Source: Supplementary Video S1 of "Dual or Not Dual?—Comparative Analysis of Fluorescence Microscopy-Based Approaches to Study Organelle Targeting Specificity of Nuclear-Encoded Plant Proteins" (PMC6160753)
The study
The authors compare four ways of expressing the same fluorescent reporter constructs in living plant cells (particle bombardment, protoplast transformation, Agrobacterium infiltration, stable transgenic plants), to see in which organelles, mitochondria and/or plastids, nuclear-encoded proteins end up.

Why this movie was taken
It is cited in the section on particle bombardment, where isolated upper epidermal cells of Arabidopsis thaliana leaves transiently express the first 100 amino acids of a candidate protein fused to eYFP (35S promoter). The movie has no descriptive caption, so the exact construct, and strictly the species, are not confirmed. Single panel; yellow is most likely the eYFP signal, and no chlorophyll channel is shown. Structures are not labelled in the frames. Imaging in the study was by confocal microscopy. The printed clock runs from 0 to 121.68 s over 40 frames, about 3.1 s apart. A white scale bar is present; its length is not stated.

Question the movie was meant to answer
What do the fluorescent structures in such a cell look like, and what, if anything, happens to them over about two minutes?

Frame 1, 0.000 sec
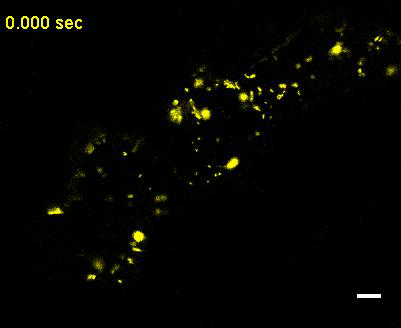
A single leaf epidermal cell, probably hit by a DNA-coated gold particle, appears to be making a candidate protein's first 100 amino acids fused to eYFP. In plants generally, such N-terminal presequences are recognised by import receptors on mitochondria or plastids, the chain is threaded in unfolded, and eYFP folds inside, so fluorescence marks the organelle that accepted it. A dual-targeted presequence is accepted by both. A large vacuole normally presses the cytoplasm into a thin cortical layer and strands, where myosin hauls mitochondria along actin while the bulkier plastids move less. The movie asks which organelles hold the reporter and how they behave over two minutes.

Already the reporter sits in discrete compartments, with little diffuse cytosolic signal, as expected if most of it has been imported. Two size classes carry it: about seven large, bright, rounded or wedge-shaped bodies, probably plastids, and many small dots and short rods, probably mitochondria. That suggests dual targeting, but without chlorophyll or a mitochondrial marker, clumped mitochondria or reporter aggregates could also form the large bodies. Two large bodies bear extensions: one sends a faint, thin thread toward nearby puncta, and one of the two central bodies sends a brighter, bent arm toward its neighbour. Either could be a stromule, a stroma-filled plastid tubule, or a mitochondrion lying against a plastid. Dark gaps between the organelles fit vacuole, and fainter bodies probably lie out of focus. Motion cannot yet be judged.

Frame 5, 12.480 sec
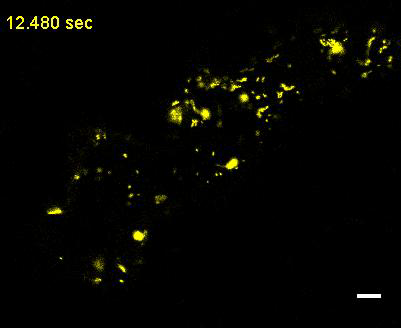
The cell is actively moving its small organelles while most of the large ones stay put, so this is transport within living cytoplasm, not drift of the whole cell. The brightest large bodies keep their places for 12 seconds, while the dots and rods around them rearrange from one frame to the next; several leave the body near the cell's lower end, and short, bent elements gather against the one near its upper end. In other plant cells, myosin XI carries mitochondria along actin in this stop-and-go way, which strengthens the mitochondrial reading without proving it. A few puncta in mid-cell do not move; in Arabidopsis root hairs too, some mitochondria are immobile while others travel (PMC2694364). Longer, worm-like forms appear at the upper end, but at 3-second sampling, fusion, end-to-end contact or rods turning into the focal plane look alike. A few fainter bodies fade, probably by leaving focus.

The thin extension and the bent arm both persist on their stationary bodies, favouring stromules over passing mitochondria and supporting a plastid identity for these two bodies.

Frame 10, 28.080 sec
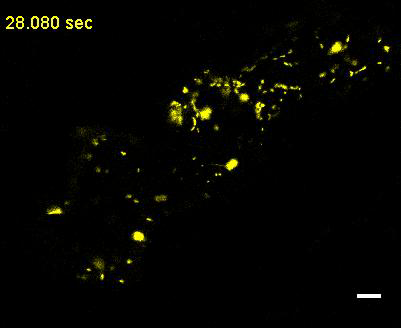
The cell keeps redistributing its small organelles, and contacts between the two size classes prove temporary. Near the upper end, the bent elements crowding the large body mostly disperse within about 6 seconds, leaving a compact bright core in the same place. That weakens the idea that this body is just a loose clump of mitochondria, though a reporter aggregate would also stay. In other plant cells mitochondria often pause beside plastids, where metabolite exchange is plausible, but chance crowding in thin cytoplasm could look the same.

Rods along the cell's upper margin intermittently line up end to end, probably on actin bundles in a cytoplasmic strand or the cortex. Transport is uneven: a pair of puncta near the body with the thin extension barely moves. Between the two large central bodies, rods and dots come and go beneath the bent arm, but the arm itself stays joined to its body, so it behaves more like a stromule than like them. The thin extension shrinks to about half its length by 15.6-18.7 s, then regrows to its longest by 28.1 s; stromule retraction and growth would explain this, though focus shifts could contribute.

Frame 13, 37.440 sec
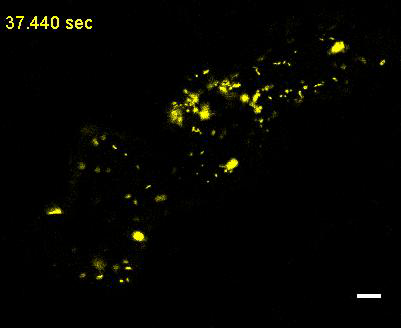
The body with the thin extension appears to be drawing it in: the tubule shortens at each successive time point, from a long thread to a thicker stub less than half as long, over about 9 seconds, while the body stays put. A steady one-way change like this favours stromule retraction over flicker, though the tip could be tilting out of focus. In tobacco-relative leaf cells, stromules extend along microtubules, and actin supplies anchor points where retracting ones pause or stop (PMC5815851); release of an anchor here is a guess.

The paired puncta beside this body, which had barely moved, now separate: one closes on the body and ends against its edge, the other stays behind. Between the two central bodies, small elements gather into a clump around the outer part of the bent arm, whose base remains joined to its body, so mobile organelles are probably crowding a fixed structure.

The cell is also emptying its upper tip: beyond the uppermost large body, signal falls to little over a third of its earlier level, and the crowd beneath that body thins. Meanwhile small organelles form a new beaded row in the upper arm, probably along an actin-lined strand.

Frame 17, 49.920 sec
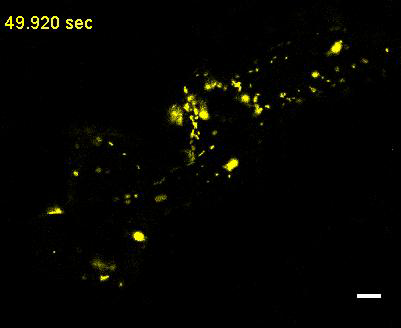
The cell is channelling small organelles into a narrow file that now runs from the crowded central region toward the body that carried the thin extension. Bent rods trail out of the crowd by 43.7 s; the path then looks broken, with a long element off to one side, and by 49.9 s it holds a fuller beaded chain. Repopulation of roughly the same route suggests a shared track, probably actin bundles in a cytoplasmic strand, with mitochondria moving along it at different times. At this sampling, neither individual identities nor net direction is certain, and the beads need not be fused.

The large bodies hold position throughout, so bulk cytoplasmic flow is unlikely to explain the file. The presumed stromule stays a short stub, supporting retraction over brief defocus, and the punctum at that body's edge probably comes away again.

The central organelles arch around a dark space; this could be the nucleus, where plastids and mitochondria often gather, or just vacuole.

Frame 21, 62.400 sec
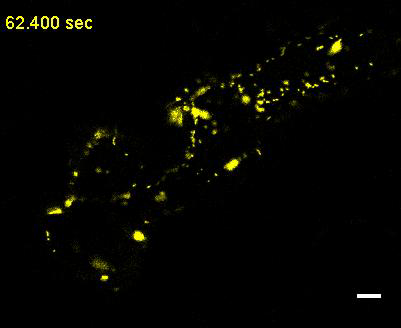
The cell is now spreading its small organelles into its upper arm, and some compact groups are coming apart. Near the steady round body there, a bent cluster holds together until 56.2 s, opens into branched or looped forms at 59.3 s and is separate short pieces by 62.4 s, while a beaded row fills in beyond it. Resolution cannot separate mitochondrial fission from touching mitochondria moving apart. Farther along, a mid-sized round body blurs, elongates and is gone by 62.4 s. It was probably a mitochondrial cluster or a plastid leaving focus, so size alone does not identify plastids.

The central file loosens, then returns as a thinner chain with faint elements continuing toward the cell's lower part; its route therefore probably extends there rather than ending near the presumed stromule. Small elements also gather beside the wedge-shaped body at the lower edge. The brightest large bodies still stay put, so transport remains selective.

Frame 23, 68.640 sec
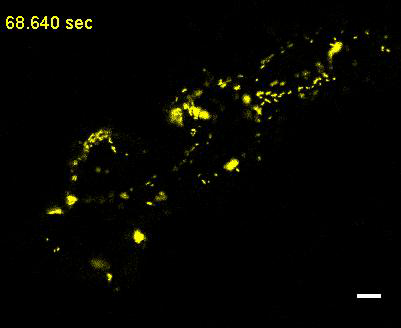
The cell is sending a burst of small organelles into its lower lobe, above the wedge-shaped body. Signal there stayed near its starting level until about 53 s; by 68.6 s it is more than three times higher, as a blurred arc around a dark space fills with crowded dots and ring-like forms. Dim organelles fixed in the same lobe, and the wedge itself, keep their brightness, so arrival is likelier than movement into focus. In other pavement cells, cytoplasm is thicker at lobe ends and organelles can pile up there (PMC11094753). Next to the wedge, an elongated body becomes patchy, then compact, behaving more like regrouping mitochondria than a rigid plastid.

In the upper arm, the loose pieces left by the opened cluster line up by 65.5 s and form two or more nearly parallel beaded rows by 68.6 s, probably on several actin bundles. The separate beads favour touching mitochondria moving apart in the earlier cluster, without excluding fission. Below the central crowd, the chain thins to a small knot and a faint slanting line, so the route may have shifted. The uppermost large body gains a short tail at 68.6 s: an emerging stromule or a touching mitochondrion.

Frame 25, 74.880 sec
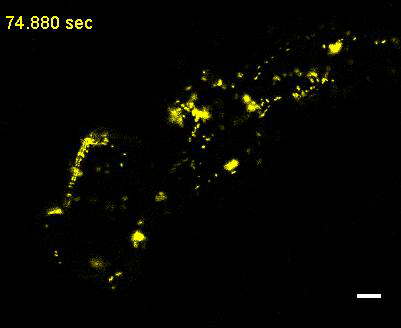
The cell is drawing the burst in its lower lobe into a dense file along one margin, and the file is advancing toward the wedge-shaped body. The loose arc of dots and rings compacts by 71.8 s, and by 74.9 s it is a nearly straight beaded row that fills about four-fifths of the margin, against about a sixth in the first 40 seconds. Myosin-driven transport along actin bundles probably lines these mitochondria up, although a strand shifting or tightening could straighten them too.

The compact body beside the wedge broadens, then is gone by 74.9 s, as a new clump appears partway along the file. It may have travelled there or broken up into the row; either way, this supports a mitochondrial cluster over a fixed plastid. The wedge itself stays.

At the uppermost large body, the tail gives way to a separate element at 71.8 s and is absent at 74.9 s, favouring a touching mitochondrion over a stromule. Small pieces regroup against the steady round body, and a beaded chain again leaves the central crowd, so routes are reused.

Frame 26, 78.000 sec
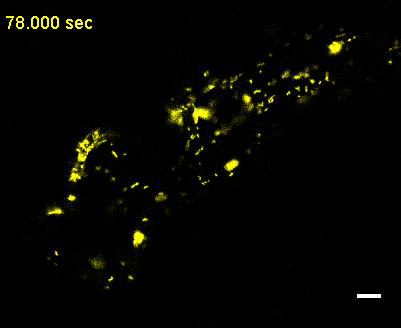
The cell keeps its lower burst moving while another gathering breaks up. Signal in the lower lobe now peaks at about four times its starting level; the file widens into a patchy double arc whose apex begins to clear while its middle grows denser, as expected if organelles are passing along the margin rather than simply scattering. Just above the wedge-shaped body the margin is empty except for one compact element. Organelles probably move at different speeds along several actin bundles; a shifting strand could add to this. The pieces packed against the steady round body do scatter within one 3-second step, leaving its core in place and short rods and a small ring beside it, so that gathering was brief. The ring could be a curled mitochondrion or a few touching ones.

A hazy band, which showed briefly in much the same place at 43.7 s, now borders the dark space between the round body and the central crowd and ends in a brighter spot. It probably contains organelles just out of focus in cytoplasm around a nucleus or vacuole; a faint plastid extension is less likely but possible. The brightest large bodies remain anchored.

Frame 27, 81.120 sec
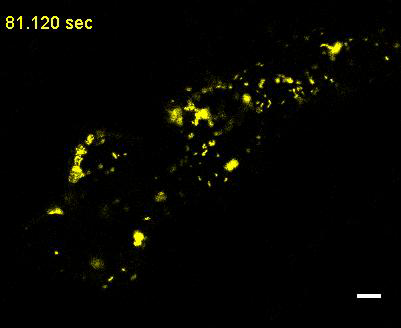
The cell clears the start of its marginal file while the middle stays dense, and the file breaks into knots, so its organelles do not move as a unit. The patchy double arc becomes a single row of clumps with gaps between them and a broad mass at its lower end, while the inner branch nearly vanishes. Mitochondria probably bunched where some stalled on actin and others caught up, though some may have left focus. The compact element near the wedge-shaped body is gone, and so are the short rods inside the cell between the file and the central region, yet a small rod nearer the file barely moves, so transport remains uneven.

Small elements collect between the two central bodies. The one that has carried the bent arm, now half hidden by them, also bears short projections on its lower side, one of them new. The uppermost large body gains a curved arm on the side away from its earlier tail. These could be touching mitochondria or new stromules; persistence would help decide. The hazy band weakens by about a third and grows patchy, which fits organelles passing near the focal plane, although part of it remains.

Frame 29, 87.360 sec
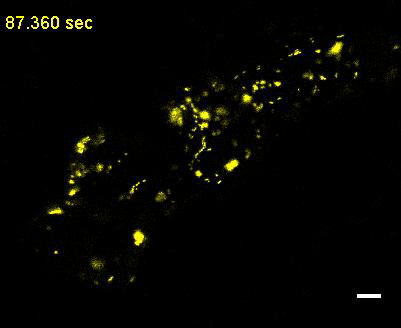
The cell partly settles what its large bodies' arms are. At the uppermost body, the curved arm becomes a line of separate rods by 84.2 s and rods lie farther off by 87.4 s, so it was most likely mitochondria in contact. The central body is briefly linked to its neighbour by an arch of small elements; when these move off, its compact core still carries the bent arm, with beads beside it. That arm has outlasted repeated crowding since the first frame, so a stromule is likelier, although an anchored mitochondrion would also fit.

The burst along the lower margin has travelled: its brightest part passed from the apex toward the wedge-shaped body over about 15 seconds. The file then splits into an upper clump, beads leading to the wedge and a row into the cell interior, probably along a strand crossing the vacuole. Below the central crowd, scattered dots give way to a kinked, side-branched chain, perhaps following an actin junction, although an elongated mitochondrion could contribute. At its far end a compact round body appears where almost nothing showed before, by arrival or refocusing. Another slanting chain replaces a few dots in mid-cell, beside the faint round body.

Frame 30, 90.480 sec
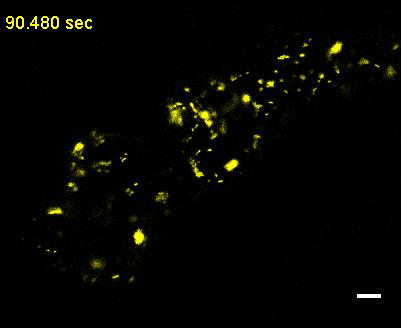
The cell breaks up the kinked chain below the central crowd and piles organelles at its far end. Two short rods remain near the former kink, while a dense tapering clump now trails from the newly appeared small round body below. Mitochondria probably moved down the actin track and stalled there, although identities cannot be followed across one 3-second step. Because the "side branch" persists as a separate rod while the chain disperses, touching mitochondria now look likelier than one long branched mitochondrion. Two small elements just beyond the clump barely move, so transport is still locally selective.

A hazy band lies beside the steady round body again, but about one large-body width nearer the middle of the dark space than before. A fixed rim around a nucleus would not shift like this; organelles or cytoplasm passing just above or below the focal plane fit better.

Elsewhere, with the crowd thinned, the bent arm on one central body stands out as a narrow, continuous tubule; the mid-cell chain scatters into a few dots, and the marginal file thins, while the brightest large bodies hold position.

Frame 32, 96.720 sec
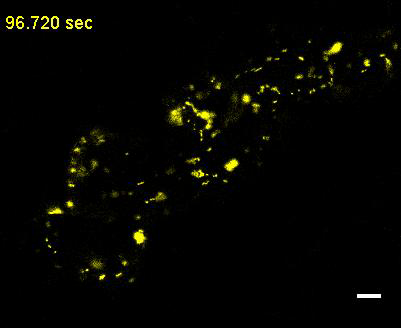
The cell is lining its small organelles up along both sides of its upper arm. Scattered rods become a dashed row near the upper margin by 96.7 s, while others form a hooked chain beyond the steady round body and continue as dots toward the uppermost body. Separate actin-lined cytoplasmic layers flanking the vacuole would explain the dark space between rows.

The bent arm on one central body now looks continuous, narrow and kinked, and stretches farther toward its neighbour; with passing organelles gone, its form fits a stromule best, though a mitochondrion held against a plastid is not excluded. A shorter hook continues on the body's opposite side. The steady round body's tail at 93.6 s separates again, behaving like transient contact.

The trailing clump below comes away as a separate, looser piece while the small round body stays, so only part of that pile was a brief stall; the round part could be a plastid now in focus or a tight cluster. At the lower margin, the upper clump breaks into beads, and a compact element brightens beside the wedge, by arrival or refocusing. The hazy band fades and returns in place, suggesting a structure that lasts at least several seconds.

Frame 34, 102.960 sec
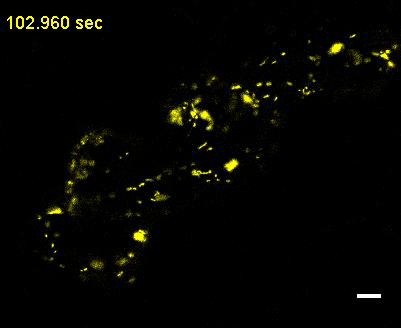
The cell is filling a file of small organelles down its middle. Two rods and fainter elements below the central crowd mark a slanting line at 99.8 s, with dots already lying toward its lower end; by 103.0 s these are a continuous beaded row. Its leading bead is no farther along than before, so an actin-lined strand is being populated, but a direction is not yet shown. The small round body near the stationary puncta draws out a thin tail: probably mitochondria leaving or touching it in single file, or a short stromule.

On the central body, a knob and separate dots gather under the bent arm, but the arm itself still runs out in its old place. This separates the two: the dots behave as mitochondria, the arm as part of its body. The shorter hook on the opposite side persists.

Beyond the uppermost body, the cell's tip, nearly empty from about 37 s to 87 s, is again as full as at the start, so organelles are returning there. The hooked chain beyond the steady round body breaks into dashes, some now touching that body. The marginal beads blur, then regroup, and the brightest large bodies stay anchored.

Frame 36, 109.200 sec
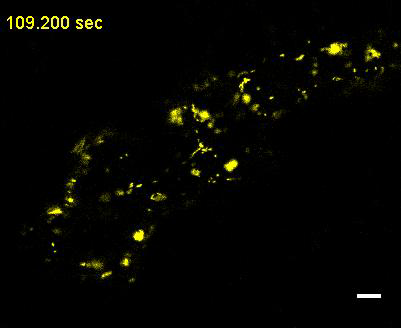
The cell moves its mid-cell file toward the lower end: the leading beads advance by 106.1 s, and by 109.2 s the file's upper stretch is nearly empty, with beads bunched ahead. Front and rear shifting the same way supports net transport along a strand over mere refocusing. Below the central crowd, one rod has stayed at the same spot since the kinked chain broke up, and a forked group now forms on it. Reuse of this place favours an actin junction that organelles repeatedly enter, perhaps with one mitochondrion held there.

The central body's lower hook breaks into beads after about 16 seconds, so it was probably mitochondria in prolonged contact; the bent arm opposite remains. An arm on the steady round body likewise becomes a separate bent chain above its rounded core.

At the uppermost body, a blurred lobe appears as the faint body beside it vanishes, suggesting contact. By 109.2 s short arms project from both sides; passing mitochondria or stromules remain possible. The branched group beyond contracts into a patchy clump, fitting regrouping mitochondria, while the brightest large bodies stay anchored.

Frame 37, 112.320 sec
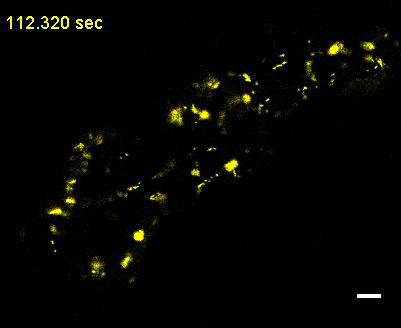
The cell's mid-cell route now appears as one slanting line: faint elements fill the stretch behind the leading rods, and dim ones continue ahead toward the wedge-shaped body. That supports a continuous actin-lined strand running partly out of focus, along which mitochondria travel in groups.

The forked group below the central crowd disperses, leaving short dashes, while a dotted chain forms just below the small round body. Mitochondria probably left the fork by another branch, though 3-second sampling cannot link them. The large body nearby gains a thin side projection where a separate rod lay beneath it; a touching mitochondrion is likelier than a new stromule. The central body, its hook gone, keeps the bent arm as a thicker stalk.

The hazy band from the steady round body returns as a longer arc around the dark space, favouring a lasting cytoplasmic layer. The uppermost body loses its two clear side arms, again fitting brief contact, although dim material remains on one side. Near the lower end, a dim body that has held its place throughout brightens as beads and a rod close on it, so it is probably an out-of-focus plastid rather than a mitochondrial cluster. The brightest bodies stay anchored.

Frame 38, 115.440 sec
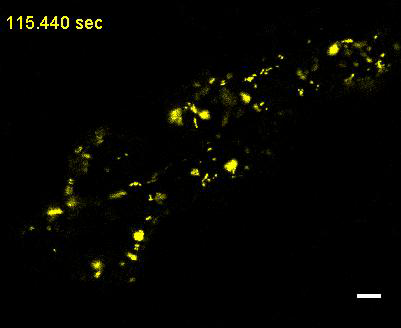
The cell is rebuilding a transport row along its upper margin while looser groups come apart. The separate rods there become a dashed line that starts just above the steady round body and ends in a bright pair, probably mitochondria recruited onto one actin bundle. At the cell's upper tip, a sizeable body that lay beyond the uppermost body gives way to scattered dots, and a patchy body above the central pair also divides into pieces. Both were therefore probably mitochondrial clusters, though plastids leaving focus remain possible. The uppermost body becomes compact, with a rod and dim material arching away from it, which again suggests contact rather than a stromule.

The hazy band now appears as patches clear of the round body, arguing against an extension of it and fitting out-of-focus cytoplasm or organelles.

In mid-cell, an elongated element brightens ahead of the leading rods, by arrival or refocusing. The side projection on the large body below shortens to a stub with a dot beyond, so contact and retraction remain indistinguishable. The brightest bodies stay anchored.

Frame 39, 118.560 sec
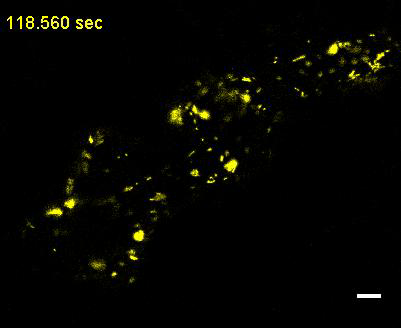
The cell goes on refilling its upper tip: scattered dots gather into branched and forked groups, and the tip beyond the uppermost body now holds about twice its starting signal. The uppermost body itself is unchanged in size, so arrival is likelier than refocusing. The rod arching from that body is replaced by beads, again suggesting passing mitochondria.

Along the upper margin, the middle of the row clears within one 3-second step, while a long, straight rod lies farther along the same line, toward the uppermost body. Mitochondria may have run along the actin bundle in that direction, although the rod could also have entered focus. The hazy band reaches the steady round body again, but from the opposite side of the dark space to earlier bands, so it is probably different material and says little about an extension.

In mid-cell, a rod lies between the earlier positions of the leading rods and the element ahead of them, so either could have moved, and a dim smear lies beyond. The large body below still bulges where its side projection stood, and short elements appear on its opposite side, so a stromule drawn in and a mitochondrion pressed against it both remain possible. The brightest bodies stay anchored.

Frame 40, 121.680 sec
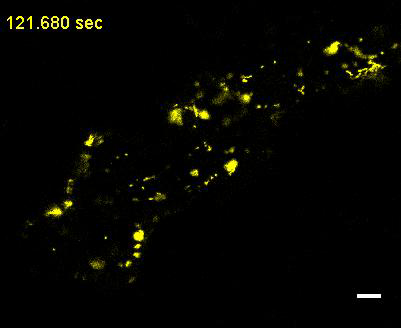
The cell ends the movie by drawing the upper tip's organelles into longer lines: the forked groups become a branched, nearly continuous row, and a hazier band curves away from the uppermost body. The tip now holds about six times the signal it had near 60 s, so this is a real regathering after a long depletion. Mitochondria probably lined up along converging actin bundles; fusion cannot be told from end-to-end contact. The uppermost body loses its beads and now tapers toward the band, through contact or a short stromule.

The long rod on the upper-margin line is gone, with only spaced dots behind it and a blurred element and small branched cluster nearby. It may have moved on, broken up or left focus, so a direction there remains unsupported. Near the lower end, beads form a curved chain beneath a large round body that stays put, while the mid-cell lead rod disappears.

Across two minutes, steady large bodies and mostly restless small ones fit plastids and mitochondria sharing the reporter, and the bent arm still joined to its central body supports a plastid there. A few puncta never moved, so small size does not guarantee mobility. Dual targeting is therefore plausible, but only organelle markers could confirm it.

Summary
The cell appears to sort one reporter into two organelle populations that behave differently. Presumably, import receptors recognise the N-terminal 100 amino acids and eYFP becomes fluorescent inside the organelles; the movie shows only the outcome, compartment signal with little diffuse cytosolic signal from 0 s. About seven bright large bodies, probably plastids, hold position to 121.7 s. Most small dots and rods, probably mitochondria, rearrange at nearly every 3 s step, likely pulled by myosin along actin, as known in other plant cells; a few puncta never move.

The small organelles repeatedly lined up and dispersed, and their distribution changed. The upper tip lost about two thirds of its signal by 37.4 s, stayed depleted until about 87 s, then refilled to about twice its starting level. A burst filled the lower lobe to about four times its starting signal at 78.0 s, its crest passing along the margin toward the wedge-shaped body (71.8-87.4 s), and left the lobe at about twice that level. A mid-cell file also moved toward the lower end (103.0-109.2 s). Thus directional movement was local and brief, with no cell-wide current shown. One thin, probably stromule-like extension shrank, regrew and shortened again between 28.1 and 37.4 s; a second, bent arm on a central body lasted throughout.

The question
The movie answers this partly. It clearly shows what the structures look like: a few large, rounded or wedge-shaped bodies and many dots, short rods and occasional rings. It also clearly shows what happens: the brightest large bodies stay while most small elements move, gather and disperse (compare 0, 62.4, 78.0, 109.2 and 121.7 s). Apparent chains often split into beads, and some mid-sized bodies come apart, so size alone does not define a plastid.

Identity remains open. Two behaviours and two tubule-like extensions fit plastids plus mitochondria, and hence dual targeting, but stationary mitochondrial clusters or reporter aggregates could explain some large bodies. Fusion and fission cannot be resolved here, individual paths cannot be followed, and arrival cannot be fully separated from movement into the single focal plane.

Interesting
First, two large bodies carry tubule-like extensions that behave differently: one retracts to a stub by 37.4 s, the other stays joined to its body in every frame while small organelles crowd and leave it. Both could be stromules, the second perhaps anchored, as actin anchors stromules in other leaf cells (PMC5815851). Confidence is moderate, because a focus change or a held mitochondrion could mimic them. Fast z-stacks with a stroma marker would test this.

Second, organelles reach the upper tip and lower lobe in waves. Cytoplasm is known to be thicker at pavement-cell lobe ends (PMC11094753), so these may be temporary reservoirs fed by actin strands. Confidence in the lobe's wave is fairly high, because fixed neighbours kept their brightness; confidence in the mechanism is low. Volume imaging with Lifeact, then latrunculin B or myosin XI mutants, would test it.

Third, small organelles reuse one place below the central crowd, with a kinked chain (87.4 s) and later a fork (109.2 s) around a rod that stays there, and elsewhere touch large bodies, then separate, one hook lasting about 16 s (90.5-106.1 s). The first could mark an actin junction; the second brief tethering or chance crowding. Confidence in function is low. Two-colour markers, contact-site reporters and dwell times compared with randomised tracks would help.

